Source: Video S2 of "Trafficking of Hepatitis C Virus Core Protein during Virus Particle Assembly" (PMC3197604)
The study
The authors insert a small tetracysteine (TC) tag into the core protein of an infectious HCV clone (Jc1/core(TC)), so that core, which forms the viral nucleocapsid, can be labelled with a biarsenical dye in live, virus-producing human hepatoma cells (Huh-7.5). They use this to study where core is found in the cell and how it behaves during virus particle assembly.

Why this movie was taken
It looks at core together with the microtubule cytoskeleton. The Huh-7.5 cells stably express tubulin fused to a red fluorescent protein (red, microtubules) and core(TC) is labelled with FlAsH (green). Labelling in this study was done between 48 and 72 h after infection or electroporation; the exact time for this movie is not given. No drug treatment is mentioned. Single merged panel, live spinning disc confocal, 60x objective, about 1 frame per min, 11 frames; the printed clock runs from 0 to about 9 min 56 s. Scale bar 17 µm.

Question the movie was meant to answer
How does the labelled core protein behave over time, and what is its spatial relation, if any, to the microtubules?

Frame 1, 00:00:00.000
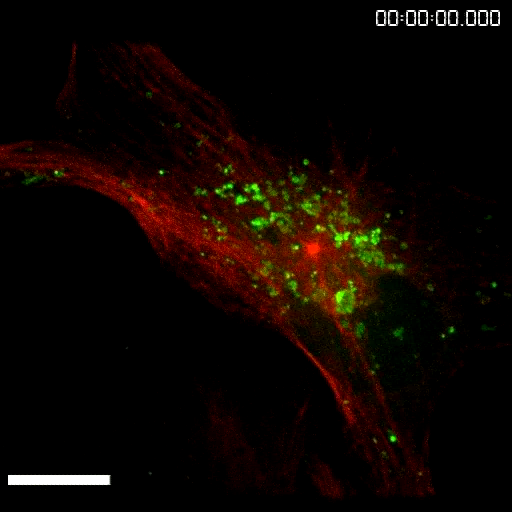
This is a Huh-7.5 hepatoma cell producing HCV core, the protein that packages viral RNA into the nucleocapsid. Work on this virus shows that core is cut from the viral polyprotein at the ER, can move onto the surface of lipid droplets, and returns to adjoining ER membranes where particles assemble and bud. Microtubules could serve this process as tracks: dynein generally carries cargo toward the centrosome and most kinesins carry it outward. The movie asks whether core travels, and whether it does so along these tracks.

Tubulin shows an intense focus, very probably the centrosome, with microtubules around it and dense bundles running into the cell's long extensions. Most core lies in the surrounding cytoplasm, beside a microtubule-poor area that is probably the nucleus. It forms clumps and hollow-looking patches, the largest about 3–4 µm across. Core coating clustered lipid droplets would look like this, but core of the Jc1 strain has been found mainly on ER membranes and on few droplets (PMC3141040), so some clumps may be ER-bound; no droplet or ER marker is present to decide. Smaller, separate puncta lie farther out, some beside bundles in the extensions; these could be trafficking core or simply small droplets. Much of the core overlaps the dense microtubule network, so proximity alone does not prove attachment. Movement must be judged from later frames.

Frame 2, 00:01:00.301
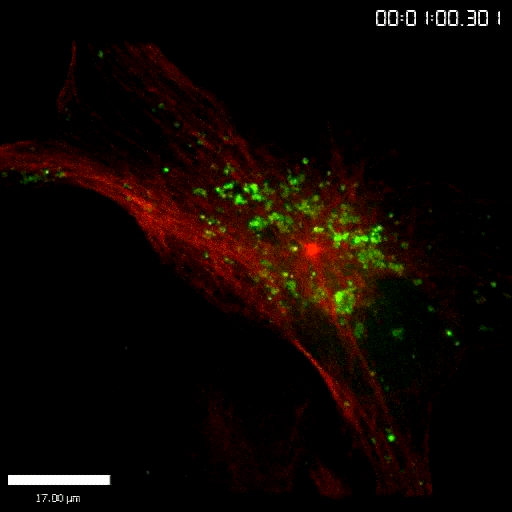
Core behaves as two populations over this minute. Most of it is held in place: the large clumps around the centrosome and the hollow-looking patch beside the nucleus keep their shape and neighbours, shifting by only a fraction of a micrometre. This fits core coating clustered lipid droplets, which are bulky and probably anchored by contact with ER membranes, so dense surrounding microtubules do not by themselves put core in motion.

The smaller peripheral puncta rearrange more. Along the bundle in one long extension, the brightest spot now sits nearly 2 µm farther from the cell body, if it is the same one. The pair beyond the nucleus has changed its arrangement, and puncta appear at new sites in the broad upper lobe. Motor-driven transport could do this, but a motor can cover tens of micrometres in a minute, so identities are uncertain, and puncta may also drift in or out of the confocal plane. The microtubule array is essentially unchanged, so wholesale cell movement does not explain these local changes.

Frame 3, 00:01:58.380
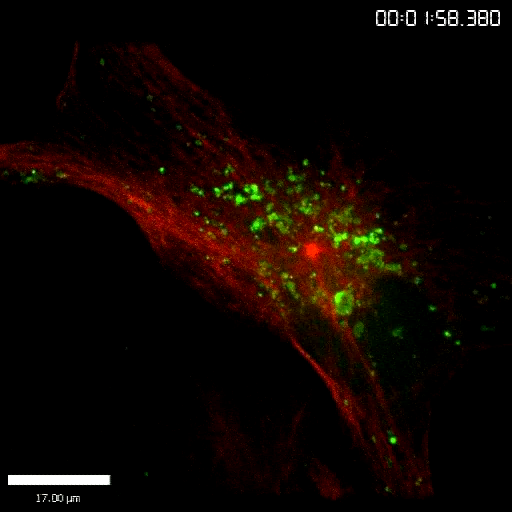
Core keeps the same division of behaviour: the perinuclear deposits stay anchored while a few small puncta relocate by a micrometre or two. The clumps around the centrosome hold their arrangement for a second minute, so they are not being visibly drawn toward it, even though dynein-driven cargo could reach it from there within seconds. The big patch beside the nucleus now shows a clearer rim around a dimmer centre, as expected if core coats a large droplet or tight droplet cluster, though a slight focus change could also sharpen the rim.

Among small puncta, one near the thick bundle probably shifted about 1 µm away from the centrosome, along the bundle's direction. In the leftward extension, the bright spot lies about 2 µm farther out, if it is the same one. By contrast, the bright punctum in the lower extension moved only about 0.5 µm. These small net shifts could be brief motor runs with pauses or tethered jiggling; minute-spaced sampling cannot separate them.

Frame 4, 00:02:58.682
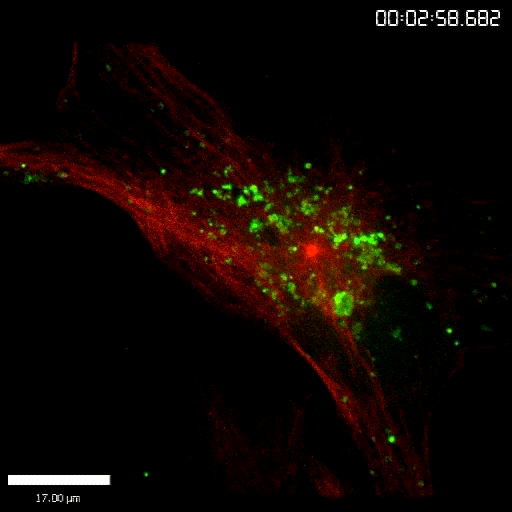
Core in the upper lobe now shows movement with a shared direction: three or four faint puncta lie roughly 1–2 µm closer to the cell body, keeping the same order along the lobe, if they are the same objects. That is the direction dynein would take them. The lobe's microtubules shift far less than this and another faint punctum there stays put, so the whole lobe moving inward does not explain it. In the leftward extension, the bright spot probably moved the opposite way, another 2 µm outward, so core is not drifting in one direction throughout the cell.

In the lower extension, a small punctum near the tip probably advances almost 4 µm toward the cell body, while the bright punctum stays nearly in place beside its bundle, showing that lying near microtubules does not ensure travel.

The deposits near the centrosome remain anchored, with only local rearrangement: one cluster beside it settles into a straighter row. The large patch looks more filled, so its clearer rim a minute ago was probably a matter of focus, not a change in core coating.

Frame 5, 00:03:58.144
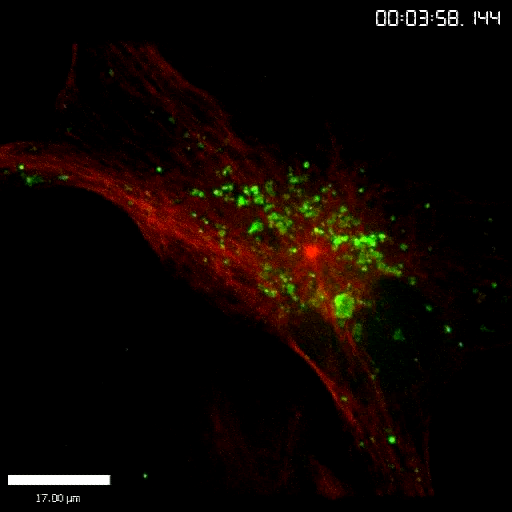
Core in the lower extension takes a long step: the small punctum that started near the tip now probably lies about 5 µm closer to the cell body, along the edge of the extension, while the bright punctum nearby remains parked. No other punctum lies on its path, so identity is fairly secure. Averaged over the minute this is about 0.09 µm/s, close to the 0.13 µm/s measured for moving core in faster imaging (PMC3252379), and the direction fits dynein, though attachment is not seen.

Elsewhere small puncta move differently from their neighbours, which argues against one shared flow. In the upper lobe, one punctum probably moves 3 µm toward the cell body and the outermost about 1 µm, while the pair nearer the cell body barely shifts. On the opposite side of the centrosome, three or four puncta instead lie about 1–2 µm farther out, if they are the same objects. Opposite directions would fit separate dynein and kinesin runs, but tracks are too faint there to show attachment. The spot in the leftward extension nearly stops after its apparent outward steps.

The perinuclear deposits still hold position. One clump near the centrosome becomes tapered, probably as its parts shift or are tugged locally, without the clump travelling.

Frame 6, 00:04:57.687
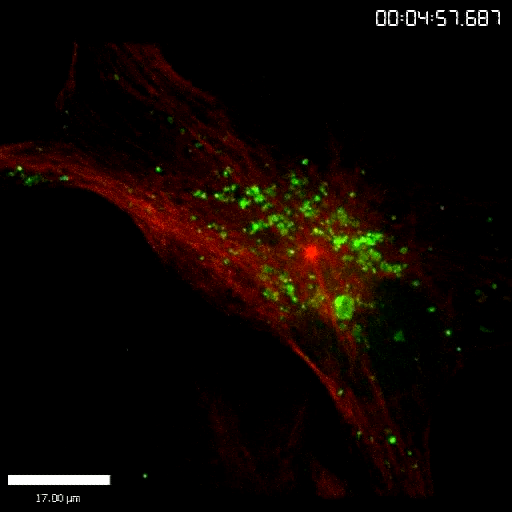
Core in the lower extension keeps moving toward the cell body. The small punctum that came from near the tip gains another 1.7 µm, and a second one farther in, until now nearly still, moves about 1.2 µm along the bundle beside it. Near the tip of the same extension another punctum brightens 2–3 µm closer in, if it is one of the faint pair seen there a minute ago. The bright punctum among them stays put and the bundles hold their course, so retraction of the whole extension does not explain this. Short dynein runs with pauses would fit, though a minute's gap hides the path taken. Beyond the clumps on the other side of the centrosome, a punctum that had already been heading outward probably goes about 2.5 µm farther.

Near the centrosome, the clump that tapered last minute now stretches toward the neighbouring cluster and nearly closes the gap, without either moving far. If these are core-coated droplets, they are probably regrouping locally; in other work, core promotes droplet clustering near the microtubule-organising centre (PMC3252379). The large patch and most other deposits remain anchored.

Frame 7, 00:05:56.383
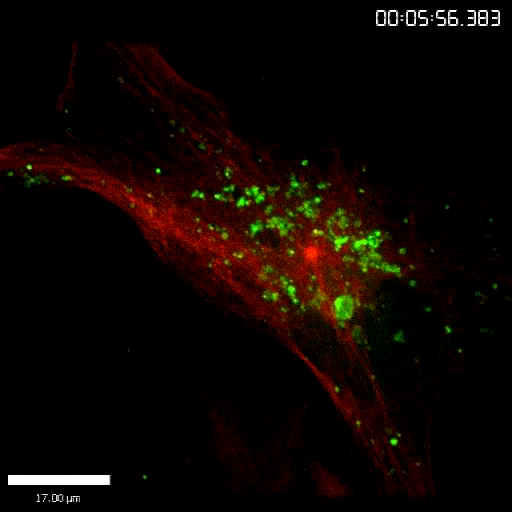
Core in the lower extension keeps heading toward the cell body, which strengthens the case for directed transport. The leading and trailing puncta beside the bundle probably advance another 0.7 and 1.8 µm, the trailing one for a fourth minute, while the bright punctum nearby again shifts less than 0.5 µm. Repeated steps in one direction fit intermittent dynein runs better than random jiggling, but attachment and the path between frames remain unseen. A small punctum also appears right beside the parked bright one, where there was none; it is probably the one that lay about 3.4 µm nearer the tip a minute ago. Moving core may have stopped at the parked structure.

In the leftward extension, the bright spot appears to reverse, lying about 1.7 µm closer to the cell body while its neighbours stay nearly still. If it is the same object, competing dynein and kinesin could explain the switch from its earlier outward steps.

Near the centrosome, the stretched clump rounds up and its gap reopens, so last minute's apparent regrouping was transient, probably reflecting local tugging or jostling. The large patch and main deposits stay anchored.

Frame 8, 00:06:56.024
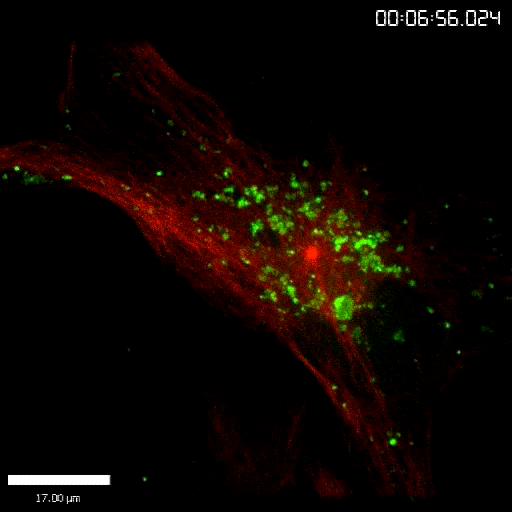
Core in the lower extension makes another long step toward the cell body. The trailing one of the two puncta now lies nearly 4 µm farther in, displaced along its bundle, if it is the same object, while the leading one gains only about 0.6 µm, so the gap between them roughly halves. Such unequal steps argue against the bundle or cytoplasm carrying both together, and the mixture of long and short steps in one direction fits intermittent dynein runs. The bright punctum farther out still stays put, and the small one that appeared beside it a minute ago is still there, so that stop is not a brief one.

In the leftward extension, the bright spot probably switches back to outward travel, about 2 µm, while the clump beside it holds position. Repeated reversals would fit cargo carrying both dynein and kinesin, though attachment remains unseen.

Around the centrosome, clumps change outline locally without travelling. A short row of faint puncta becomes clearer beside the anchored large patch, toward the nucleus; these may have entered focus rather than budded from it.

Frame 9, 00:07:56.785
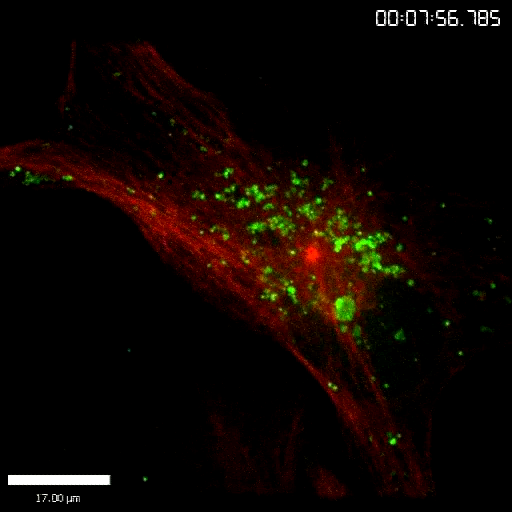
Core in the lower extension continues toward the cell body, and the trailing punctum catches up with the leading one. The trailing punctum probably covers another 3 µm or so beside the bundle, while the leader gains about 1 µm, so the two now lie only about 1 µm apart. Averaged over the minute, this is far slower than a continuous dynein run, so short runs with pauses fit better; core imaged every 2 s in other work moves in just this stop-and-start way, with runs averaging about 2.5 µm (PMC3252379). The pair could be associating or merely queued at the same place. The bright punctum farther out remains parked with its small companion. A new punctum appears on the nuclear side of the extension's other bundle; it may have travelled or come into focus.

In the leftward extension, the outer spot now lies about 1.2 µm farther in, next to the bright one, which stays still. The bright spot has remained about twice as bright as this neighbour, so confusion between the two is unlikely to account for its earlier reversals.

Near the centrosome, the clump that rounded up stretches toward its neighbour again, so this reshaping recurs without the clump travelling. The faint row beside the anchored large patch has largely disappeared, favouring a focus change over budding.

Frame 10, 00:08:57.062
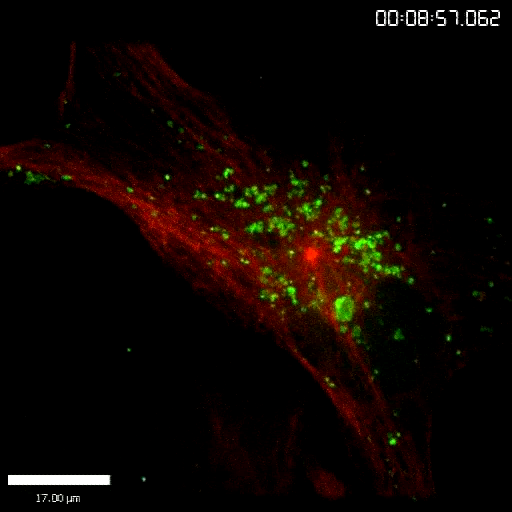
Core in the lower extension keeps moving toward the cell body, but now the two puncta go as a pair. They shift together by only about 0.8 µm along their bundle and stay close, which favours association or confinement at one site over chance queueing, though a shared local pull on the bundle edge is also possible. The slowdown again fits short dynein runs with pauses.

Near the other bundle of this extension, the punctum that appeared a minute ago is gone from its place. A similar one now lies nearly 3 µm closer to the cell body, beside the bundle, and a much fainter one about 5 µm farther out. The nearer, brighter one is the more likely match, so inward transport is probable, but a change of focus could produce either. The bright punctum there remains parked, and the bright spot in the leftward extension also barely moves. At the far edge of the nucleus, one of a pair of bright puncta probably moves 2.5 µm toward its partner.

Beside the upper lobe, the bright punctum near the thick bundle probably moves about 1 µm inward, while several others shift slightly outward, again without a common flow. The large patch and centrosomal clumps stay anchored, changing only in outline.

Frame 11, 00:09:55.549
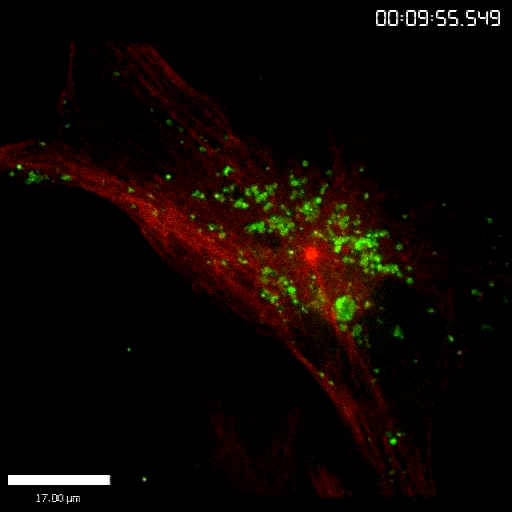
Core in the lower extension still moves toward the cell body, but the two puncta separate again. The leading one probably advances about 1.2 µm along its bundle and the trailing one less than 0.5 µm, so the gap widens from about 1.2 to 2 µm. This weakens last minute's case for association: they were more likely separate cargoes briefly sharing a site. Their unequal steps again fit intermittent dynein-driven runs, though attachment is never seen. Beside the other bundle, the punctum that had probably moved inward now holds still, and the faint one farther out has gone, as expected of something crossing the focal plane.

Near the centrosome, the stretching clump nearly bridges to its neighbour once more, local reshaping without travel. The large patch and most deposits end about where they began. Over ten minutes, most core thus behaves as if held on something bulky, such as clustered droplets or ER, while a small fraction moves in slow net steps, sometimes along microtubules. Without microtubule disruption or faster sampling in this cell, dependence on these tracks remains an inference.

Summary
Core is known to accumulate on lipid droplets and reach adjoining ER membranes where particles assemble; microtubules could carry it over longer distances. This Huh-7.5 cell shows two behaviours. Most core lies in clumps around the presumed centrosome and in a large patch beside the nucleus. From 0:00 to 9:56 these change outline but travel only about a micrometre at most. They could be anchored droplet clusters, but no droplet marker is present, and core of the Jc1 strain has been found mainly on the ER (PMC3141040).

A few small puncta relocate. In the lower extension, one probably travels about 20 µm from near the tip toward the cell body between 1:58 and 9:56, in steps from under 0.5 to about 5 µm per minute. A second moves little until about 4 min, then advances about 5 µm along the same bundle; the first catches up with it at 7:57 and they draw apart again by 9:56. A third apparently moves in and stops beside a parked bright punctum at 5:56. Elsewhere, puncta shift inward, outward or apparently reverse, so no single flow explains them. The dense microtubule bundles keep their overall layout, which argues against wholesale cell movement.

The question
The movie answers it partly. It shows fairly clearly that most core stays put for ten minutes (compare 0:00, 4:58 and 9:56), even within a dense microtubule network. The best evidence for movement along microtubules is the pair in the lower extension, displaced along a bundle from 4:58 to 9:56. Their unequal steps suggest intermittent dynein-driven runs, and fit faster imaging of tagged core, which found stop-and-start runs averaging 2.5 µm at 0.13 µm/s that nocodazole largely abolished (PMC3252379). Other puncta have less certain identities, and one bright punctum remains parked near a bundle throughout. Attachment is never resolved, minute-spaced frames hide the paths, and microtubules are not disrupted in this cell. The spatial association is visible for some puncta; dependence on microtubules is not shown here.

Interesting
1. Neighbouring puncta in the lower extension behave differently: two advance while the bright one stays parked, and a small one joins it at 5:56 and remains there to the end. They could be different structures, such as motor-bound vesicles and a tethered droplet. The difference is fairly certain, its cause unknown. Imaging several frames per second with lipid droplet and ER markers, with and without nocodazole or dynein inhibition, would test this.

2. A clump near the centrosome repeatedly stretches toward its neighbour (4:58, then from 7:57 to 9:56) and rounds up in between, at 5:56. Droplets or ER-bound core may be tugged by motors without escaping. Reshaping is moderately certain, force is a guess; fast three-dimensional imaging after motor inhibition could test it.

3. The large patch changes from irregular and hollow-looking, about 8 µm² in outline until about 2 min, to more filled and about 12–13 µm² by 3:58, and remains so. Droplets may be packing together or fusing, or core may be redistributing. Confidence is low because it also brightens, as a focus change would cause. Z-stacks with a droplet dye, plus photobleaching recovery of labelled core, would distinguish these.

